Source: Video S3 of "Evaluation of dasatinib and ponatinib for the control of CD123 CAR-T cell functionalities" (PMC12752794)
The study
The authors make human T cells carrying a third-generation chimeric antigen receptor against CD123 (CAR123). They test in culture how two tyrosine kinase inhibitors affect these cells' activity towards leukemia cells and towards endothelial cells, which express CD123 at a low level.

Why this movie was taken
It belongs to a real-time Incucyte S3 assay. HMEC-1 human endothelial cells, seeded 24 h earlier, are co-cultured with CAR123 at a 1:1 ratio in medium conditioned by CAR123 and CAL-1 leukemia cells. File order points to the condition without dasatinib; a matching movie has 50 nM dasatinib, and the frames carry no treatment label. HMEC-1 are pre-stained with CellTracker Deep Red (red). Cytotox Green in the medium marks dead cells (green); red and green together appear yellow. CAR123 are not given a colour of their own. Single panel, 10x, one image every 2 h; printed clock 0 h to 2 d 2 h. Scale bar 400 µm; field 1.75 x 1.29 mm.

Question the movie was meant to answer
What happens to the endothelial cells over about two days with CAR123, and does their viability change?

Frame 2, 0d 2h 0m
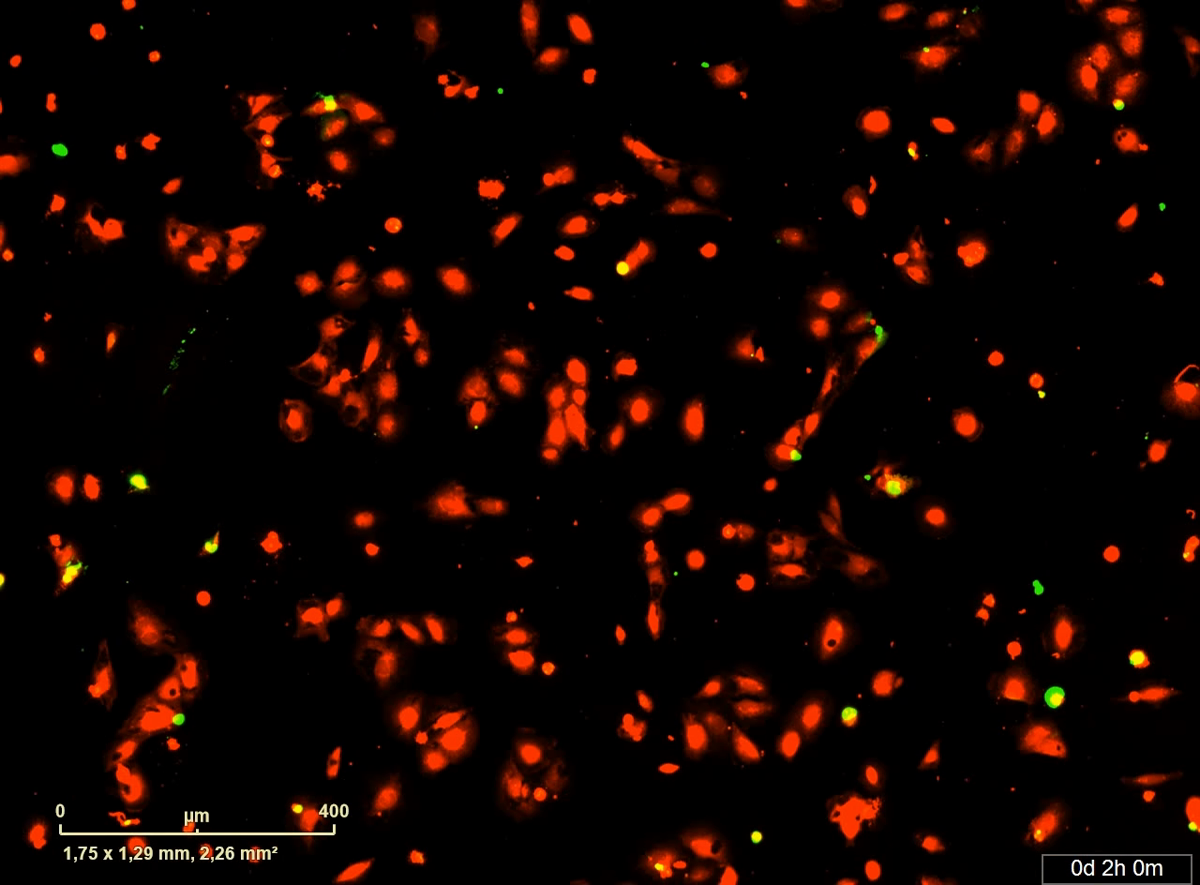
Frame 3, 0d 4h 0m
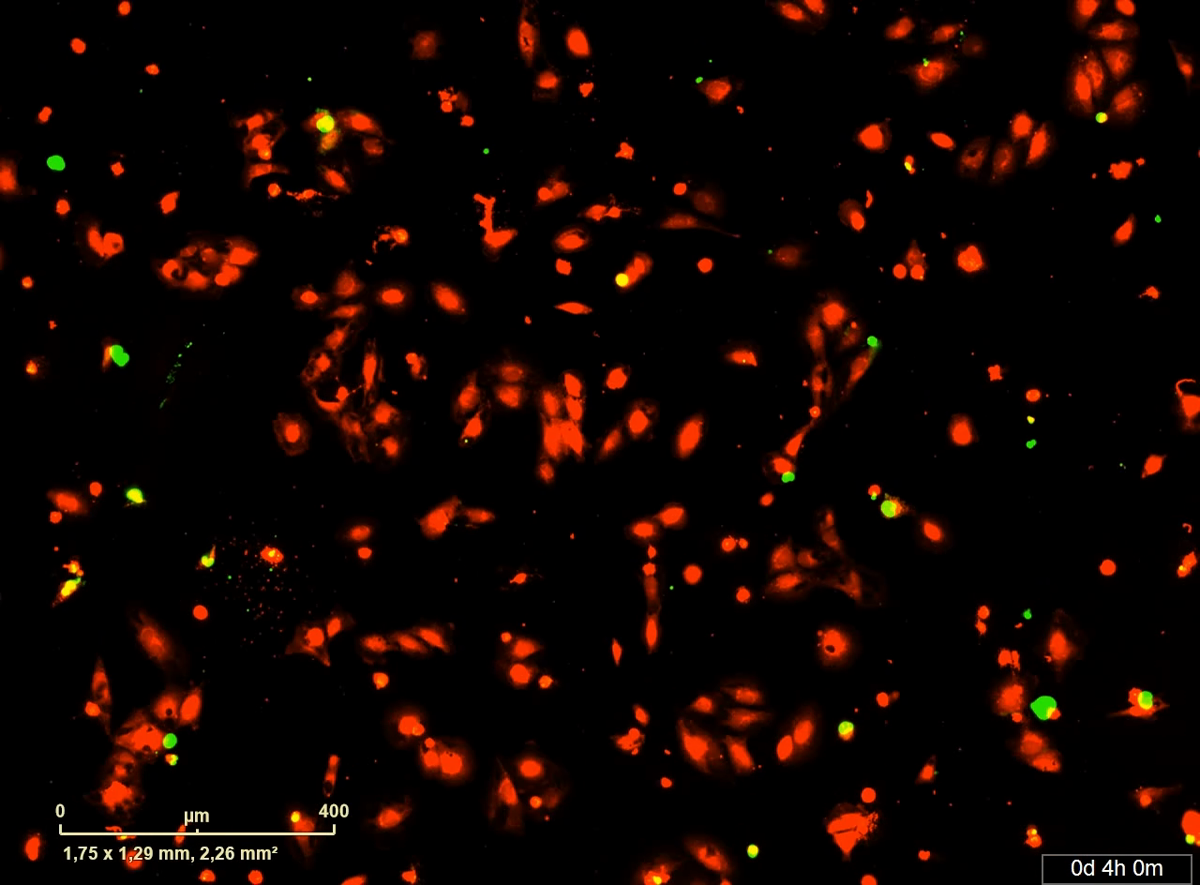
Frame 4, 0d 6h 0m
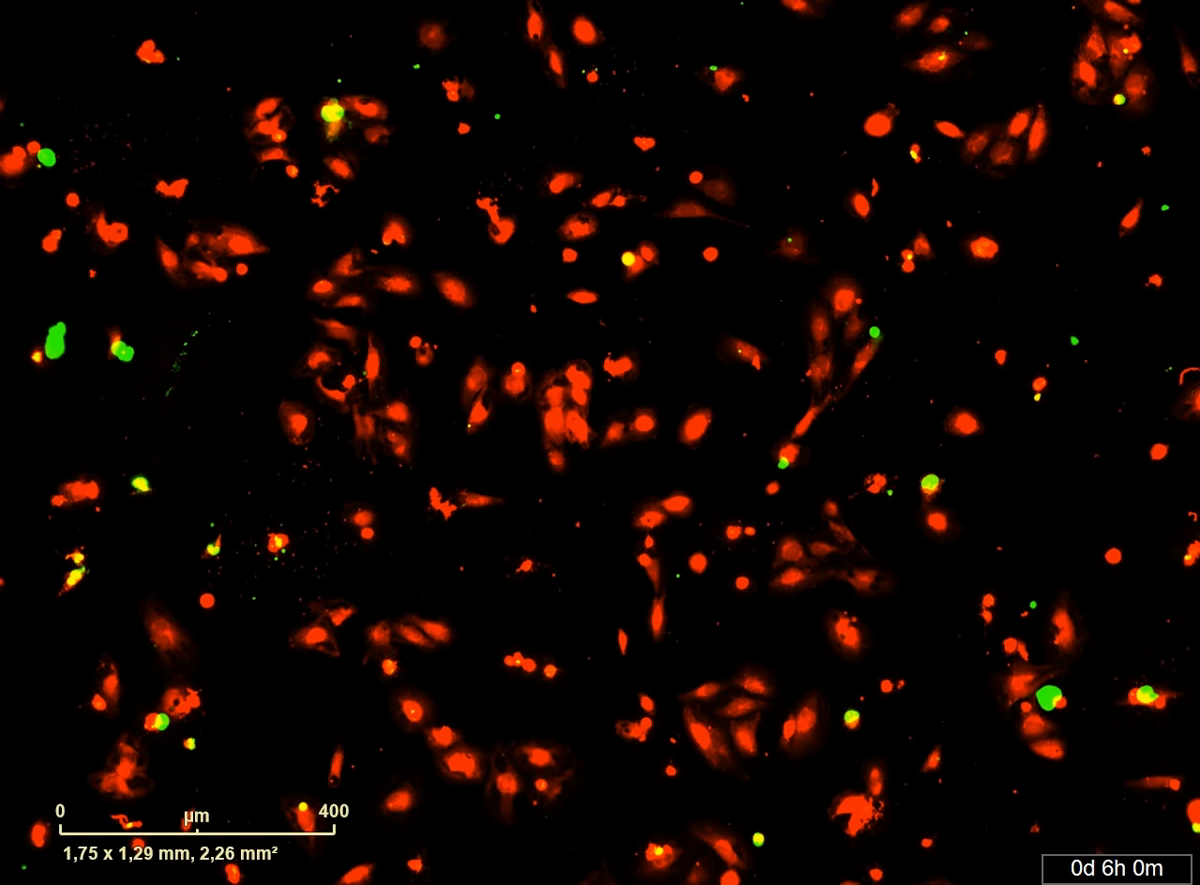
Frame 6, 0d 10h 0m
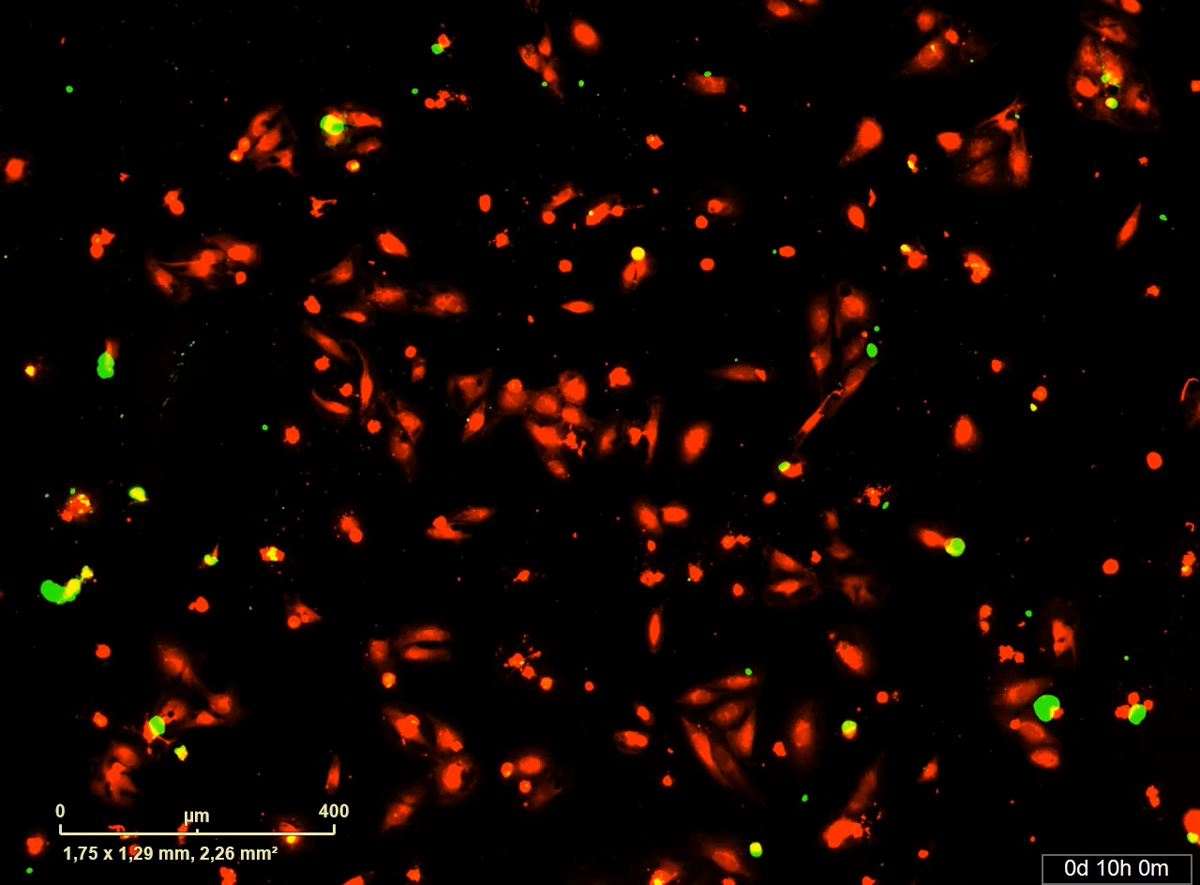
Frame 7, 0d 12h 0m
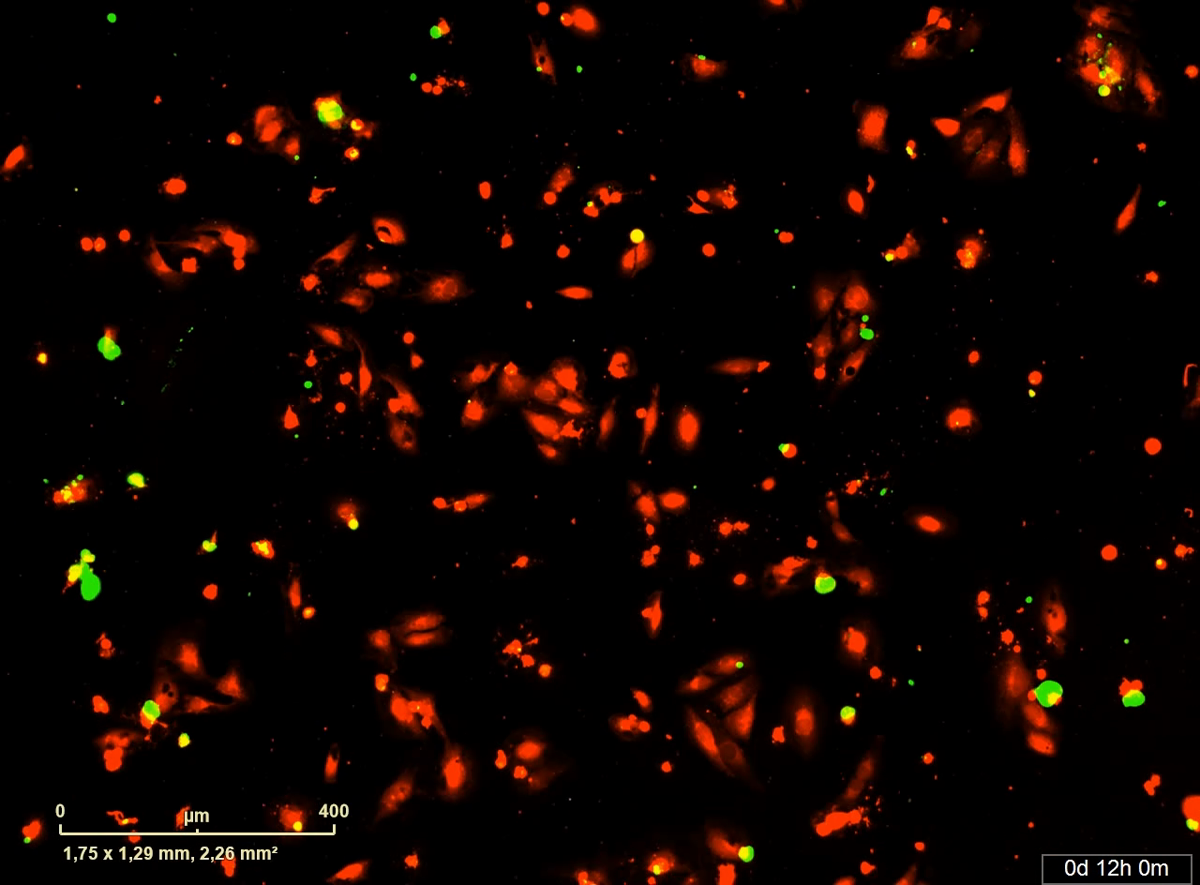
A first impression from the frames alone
Some endothelial remains stay Cytotox-poor for more than a day after collapse. Frames: one HMEC-1 is spread at 0 h and a tiny compact body at 2 h. A body of similar size keeps that place, apart from a whole-field shift at 16 h, without clear Cytotox until about 36 h and perhaps longer. The row of round bodies that fragmented by 10 h also persists with only specks. A neighbouring round body carries a clear Cytotox core from about 2-4 h, so the dye can report death there. Knowledge: without phagocytes, apoptotic cells usually become permeable within hours to about a day. Inference: the lag called late membrane rupture in the notes may often be no rupture at all. The bodies could be fragments without a nucleus, which Cytotox cannot stain, shrunken but living cells, or cells with degraded DNA. Each reading changes how Cytotox area converts to endothelial killing.

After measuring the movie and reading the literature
Some shrunken endothelial cells stay nearly free of death dye
In movies of endothelial cells cultured with CAR-T cells, 3 of 6 collapsed cells that could be followed for a day or more took little or no dead-cell dye while 2 others stained clearly, but whether the unstained ones were dead, and why they stayed unstained, was not tested.

What is missing comes first. Neither HMEC-1 movie carries a nuclear, annexin or caspase marker, and none shows endothelial cells without T cells. Death of the low-dye bodies, the reason for their low dye, and killing by CAR-T are therefore untested.

What is seen is a difference between individual collapsed cells. Six isolated cells could be watched going from spread to compact and then followed for at least 26 h, three in S3 and three in S4. Three stayed low in green, two became clearly positive, and one was faint and slowly rising. They were chosen because they could be tracked, so this is not a rate.

The first reader's body A is real. It shrinks from about 825 to 270 um2 by 2 h, then keeps its shape and its satellite specks and hardly moves until 26 h. It is probably the same body to 38 h; later it is lost. It is not free of green, however: its core is 61-67 against 54-55 in live cores, more than 64-78% of compact bodies in the same frames. Faint early dye is a serious rival. Its neighbour is positive at 2 h and brightens over a day, so staining can also be gradual. The nearby cluster held a bright green core from 6 h, more than specks.

The cleaner case is in the dasatinib movie. A cell collapses at 22-24 h inside a fixed halo of specks and stays at baseline green from 26 to 50 h. A third low-green body there is smooth, has no halo, and could be alive.

Fixed debris and stillness make death likely for body A and the halo body, two of six. Intact membrane, degraded DNA or a missing nucleus cannot be told apart. Body A collapsed within the first 2 h, so plating loss is as open as CAR-T killing.

The effect on the paper's score is uncertain. Death is counted as red and green objects over red objects, with a 220 um2 minimum. Body A falls above or below that size depending on the threshold, and the halo body mostly falls below it. The paper plots population curves only.

A dye-excluding phase of apoptosis is already known; the nearest paper I opened is PMC8720079. What remains new is the setting and the long duration in a few bodies.

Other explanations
1) Weak Cytotox from early on, called negative by eye: about 0.4 for A and 0.5 for D. For: core green above most compact bodies in the same frame, so compactness alone does not produce it. Against: flat in A over 34 h, whereas C climbs. Bleed from very bright red cannot be tested because red is clipped. It does not fit the S4 halo body.
2) Living shrunken or rounded cell: about 0.1 for A and the halo body; about 0.4 for S4 round; likely for S3 bodies E and F, followed 18 h at core green 54-56, of which E moves up to 6 px per frame.
3) Replacement by new arrivals: excluded for A to 26 h by conserved shape and satellites; open from 28 h; not supported for the halo body.
4) Anucleate fragment: about 0.2. 5) DNA degraded beyond staining: about 0.2. Neither testable here.
6) Early handling death rather than CAR-T killing: about 0.4 for A; unlikely for the S4 halo body, which collapses at 22-24 h.
7) Drift or bleaching: unlikely; positive bodies keep or gain green in the same frames.

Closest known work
Nearest: PMC8720079 (opened, passages): Annexin V-positive, SYTOX Blue-negative apoptotic L929 cells, a phase lengthened without GSDME. Same: apoptosis precedes DNA-dye uptake by a variable time. Differs: anti-Fas, 0-10 h, flow cytometry, no T cells or endothelium.
PMC6288192 (opened, passages): apoptotic cells and bodies gated as TO-PRO-3 low/intermediate in Jurkat and THP-1, 4-16 h; GSDME not needed. Intermediate dye in apoptosis by PANX1 offers a lead for A's faint green.
PMC9043813 (opened, passages): CD8 T cells cause apoptosis then secondary necrosis in NALM6 within 8 h, by FRET reporter; suspension targets.
PMC13631255 (opened, passages): calcium and membrane repair delay secondary necrosis in macrophages and Jurkat, measured at 10 h.
PMC5216387 (abstract only): apoptotic bodies usually 1-5 um and able to hold DNA; much smaller than A.
Left as new: only the setting (HMEC-1 with CAR-T) and the long duration in a few bodies.

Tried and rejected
Automatic spread-to-compact events: too few and several false origins. Run-based survival (12 runs of at least 28 h, 7 never positive, 5 positive at start): includes small debris and identity swaps, so description only. A after 38 h: track lost. CAL-1 as a rate control: different cell type. The earlier statement that A would probably be counted live was narrowed after testing five thresholds. A first run of that test returned nothing and was repeated.

